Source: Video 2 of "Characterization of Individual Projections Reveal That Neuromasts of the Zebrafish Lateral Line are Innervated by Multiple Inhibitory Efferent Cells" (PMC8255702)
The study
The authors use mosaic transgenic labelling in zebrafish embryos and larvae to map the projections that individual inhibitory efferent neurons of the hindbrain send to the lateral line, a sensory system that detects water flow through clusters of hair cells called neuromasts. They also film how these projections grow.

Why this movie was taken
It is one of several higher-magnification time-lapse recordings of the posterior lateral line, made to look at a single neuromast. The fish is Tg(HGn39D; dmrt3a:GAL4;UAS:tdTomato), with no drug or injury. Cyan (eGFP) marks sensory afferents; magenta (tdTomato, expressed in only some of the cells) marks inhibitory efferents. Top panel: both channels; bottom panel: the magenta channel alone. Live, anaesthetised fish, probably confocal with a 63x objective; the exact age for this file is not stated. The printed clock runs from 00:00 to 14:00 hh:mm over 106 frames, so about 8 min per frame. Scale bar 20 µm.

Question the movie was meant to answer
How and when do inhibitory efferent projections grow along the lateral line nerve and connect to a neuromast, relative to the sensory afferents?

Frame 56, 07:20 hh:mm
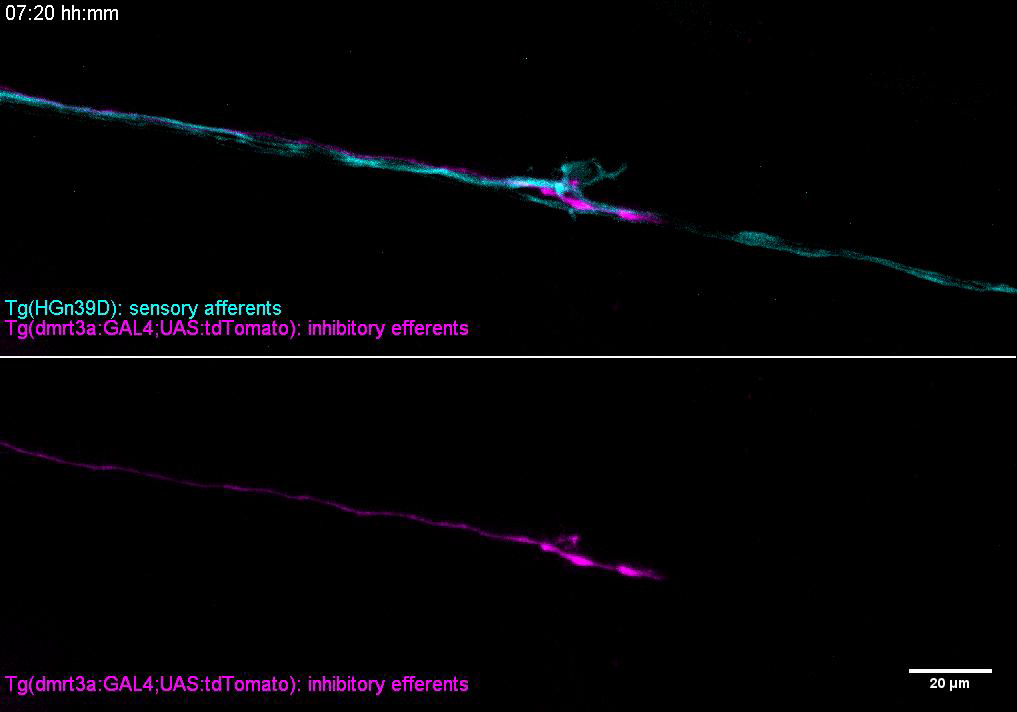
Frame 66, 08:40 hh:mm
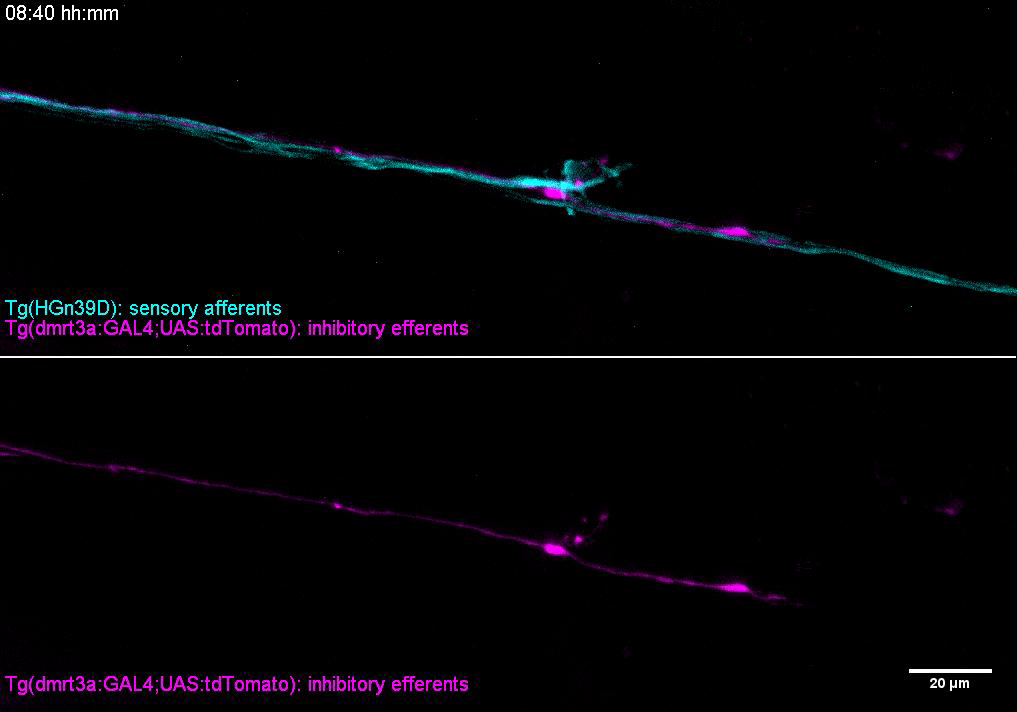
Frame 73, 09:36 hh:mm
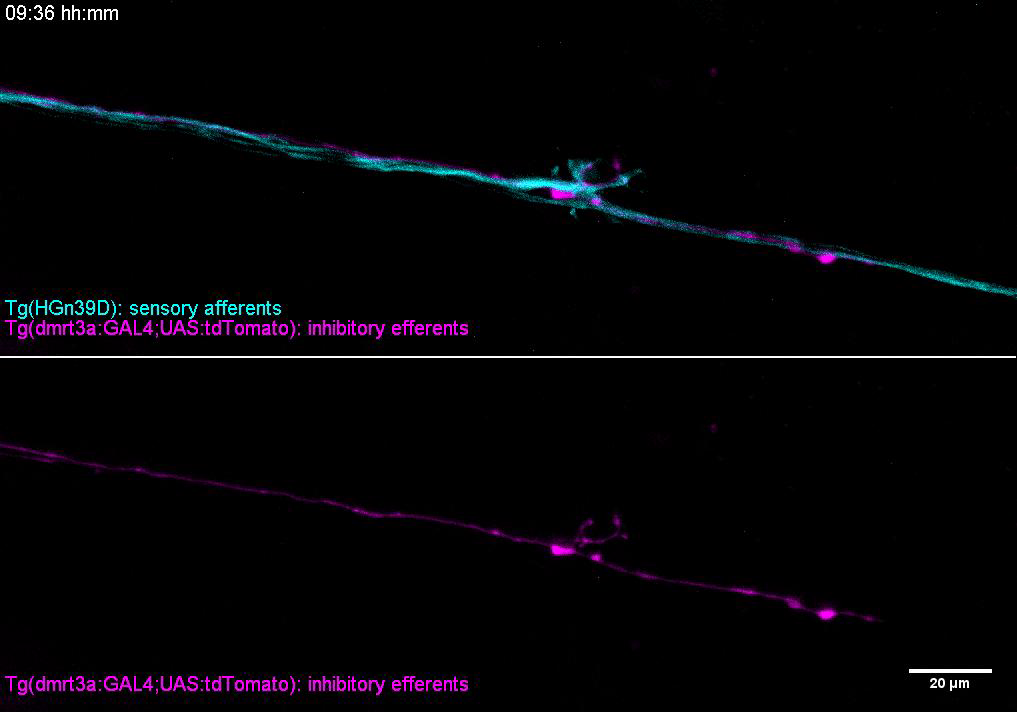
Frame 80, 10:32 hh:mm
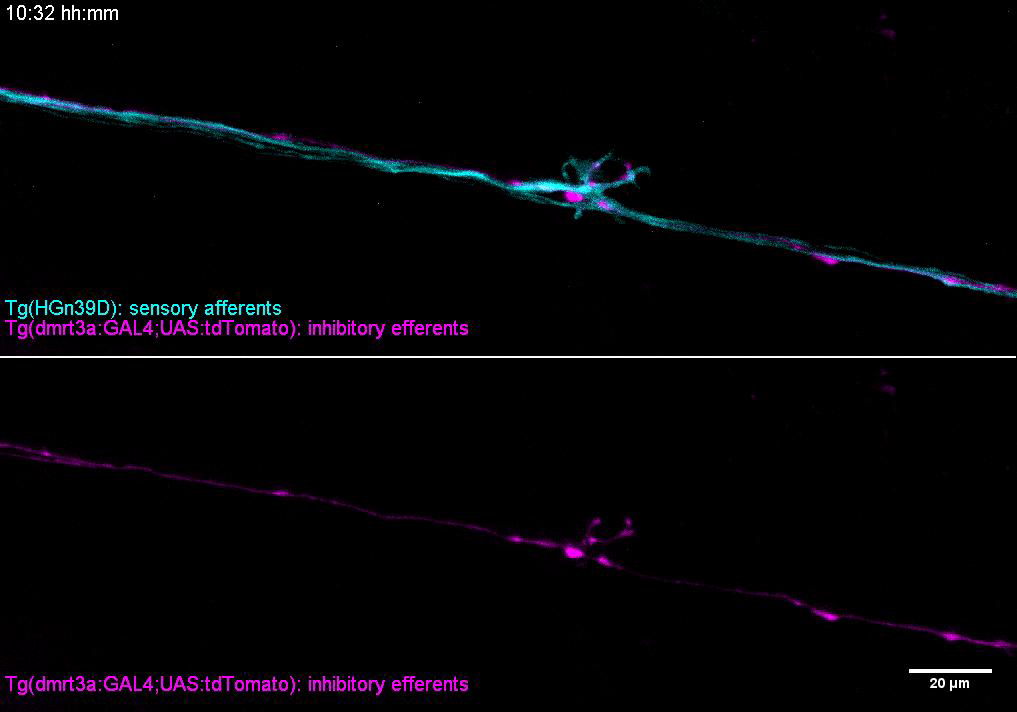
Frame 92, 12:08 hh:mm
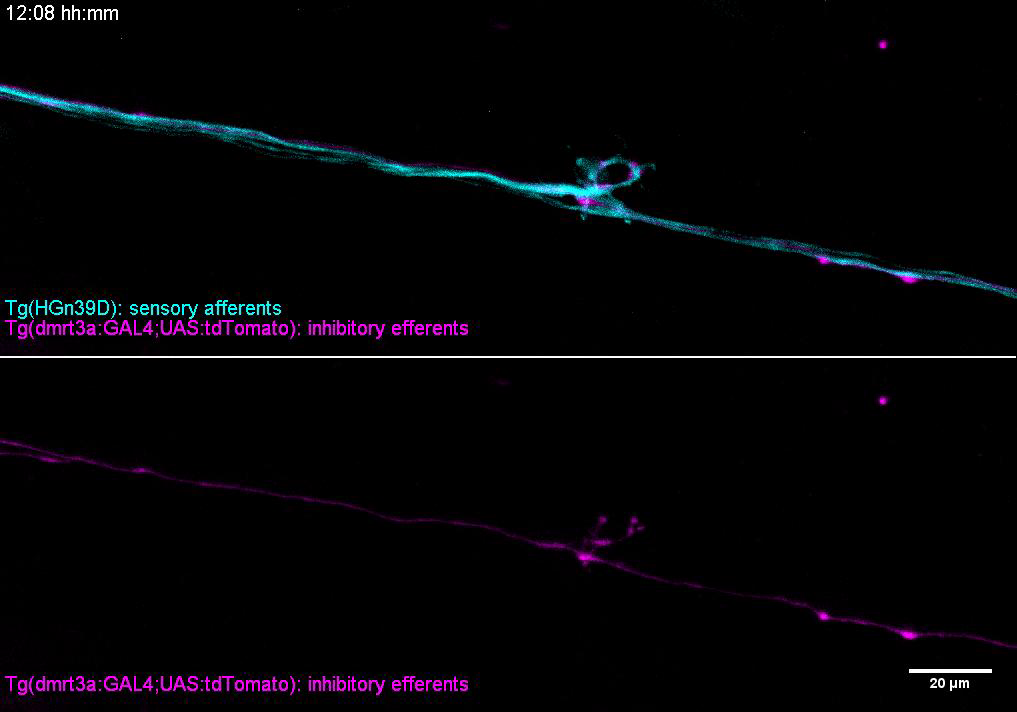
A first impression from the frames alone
Efferent collateral outlines the future ring territory before the afferents close their own ring there. Seen: collateral beads spread into the arbor from about 08:00 and form a two-armed cup by 09:36. The afferent outline of the same space becomes clear only from about 09:52 and looks complete near 11:04. Before this the afferents had a domed mesh plus side branch, so they were already beside the site. On the nerve afferents come first, but around this one cell-sized space the final afferent shape appears after the efferent arms. Inference: local order may reverse, either because the efferent influences afferent remodelling or because both wrap a newly placed or newly mature hair cell. Slow rotation or focus change could mimic the late closure.

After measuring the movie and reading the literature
Sensory fibres probably outlined the spot first
An inhibitory nerve branch seemed to outline a cell-sized space in a fish flow-sensing organ before the sensory fibres did, but in earlier frames the sensory fibres had already outlined what is probably the same space, then lost and restored the top of that outline.

What cannot be tested comes first: hair cells are unlabelled, there are no z-stacks and no efferent ablation, so neither cell identity nor cause can be settled. This is one event in one neuromast.

In the lateral line, sensory afferents reach each neuromast first and inhibitory efferents follow. The first reader proposed a local exception: around one cell-sized space an efferent collateral forms a cup by 09:36, while the afferents close their ring only from 09:52 to 11:04.

The late part is real. The efferent cup is seen at about 08:56-09:36 and the bright afferent ring is complete at 10:56-11:04. What was missed is earlier. Afferent-only frames show the sheet's upper rim and the side branch meeting to enclose a space. Measured as a topological barrier above 15 grey levels, closure is present in 2 of 8 frames before any efferent bead is in the arbor, 3 of 7 with a base bead only, and 4 of 5 at 08:00-08:32, when only isolated upper beads exist. It is then 0 of 5 at 09:12-09:44 and 24 of 24 from 10:56; background never exceeds 0.3. Against this reading, the early outline is intermittent, with weak barriers in the other early frames, and weak closure does resume at 09:52.

The hole stays 15-20 px left of the afferent branch node as both shift right, so it is probably the same territory, but it doubles in area and changes from grey-filled to dark. A different, newly placed cell remains possible. The gap may be retraction or tilt: sharpness does not fall and bead size is inconclusive.

Other movies give the opposite order in 2 of 2 testable cases. In Video 4 the terminal ring has 0.94-1.0 afferent and 0-0.03 efferent cover in 4 of 4 frames before entry, and 0.53-0.67 efferent cover afterwards. Video 3 has several afferent rings before efferent entry. Video 5 is uninformative because efferent beads are already there. In the main movie another afferent ring exists from 00:00. Efferents were not required for these rings; whether they influence later remodelling is untested.

The source paper says afferents innervate first and efferents follow their path. Its Figure 5I, at +9h28m, falls in the gap. Reorganisation of afferent loops at 2-3 dpf is described, and afferents and efferents share a compartment under hair cells.

Verdict: a reversed order is not supported; ordinary remodelling of a young afferent arbor is the likeliest account (about 70%).

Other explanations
(1) Tilt or local focus change, rather than retraction, hides the upper rim at 09:12-09:44. For: the arbor shifts right by about 4 um and the sheet and rim change together. Against: sharpness and node brightness do not fall; bead size shows no defocus confined to the gap. About 45% as the cause of the gap; compatible with the best explanation.
(2) The earlier outline and the later ring surround different cells, the later one newly placed or mature. For: area doubles, grey-filled becomes dark, early closure intermittent. Against: similar offset from the branch node. About 22%. If true, the efferent-first order around the later cell would be unresolved, not shown.
(3) The efferent instructs or scaffolds afferent closure. For: its cup precedes the final bright ring by about 1.5-2 h. Against: a left afferent ring in this neuromast exists from 00:00, before any efferent; Video 4 rings in 4 of 4 frames before efferent entry and Video 3 rings before entry. These show efferents are not required, but do not exclude an influence on this one loop. About 5%.
(4) Brightening makes the late ring look new: contributes (ROI signal nearly doubles), but does not explain barriers of 1-4 in frames 70-74.

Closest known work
Nearest: PMC8255702 (source; opened): afferents innervate first and efferents follow their path. Same order at organ level; no single-loop timing.
PMC11318972 (passages read): Sema7A study counting afferent loops and bare terminals at 2-4 dpf, with networks at 2-3 dpf described as undergoing reorganisation. Same kind of afferent loop remodelling; separate larvae rather than a followed loop for those counts, and no efferent timing in passages read.
PMC4441055 (passages read): hair-cell projections guide afferents, with more contact to afferent (20.0 um2) than efferent terminals (3.9 um2); no efferent timing.
PMC5997450 (passages read): connectome; afferent and efferent terminals share a perisynaptic compartment, which fits both tracing one outline; static.
PMC13061224 (passages read): same group; efferent collaterals appear hours after the growth cone passes; possible Artemin attraction.
PMC8545859 (passages read): efferent synapse review; nothing on order in passages read.
PMC7612129 (passages read): nothing on efferent timing.
Left as new: only one unexplained loss and return of an afferent rim in one neuromast.

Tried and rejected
The first two crops missed the arbor. A low efferent threshold (8-15) failed because the pre-efferent red baseline exceeds it; 25 gives 0-0.07 in sampled frames before upper-bead entry. The barrier test is not fair for the beaded, open-topped efferent. The node tracker jumped at frames 100-104; those values are unused. My claim that Video 5's new loop forms without efferent nearby was dropped: red cover is 0.42 at frame 8. My claim of a steady early afferent outline was narrowed to the counts in a check. Global defocus was not supported by sharpness; the bead-size proxy was inconclusive.

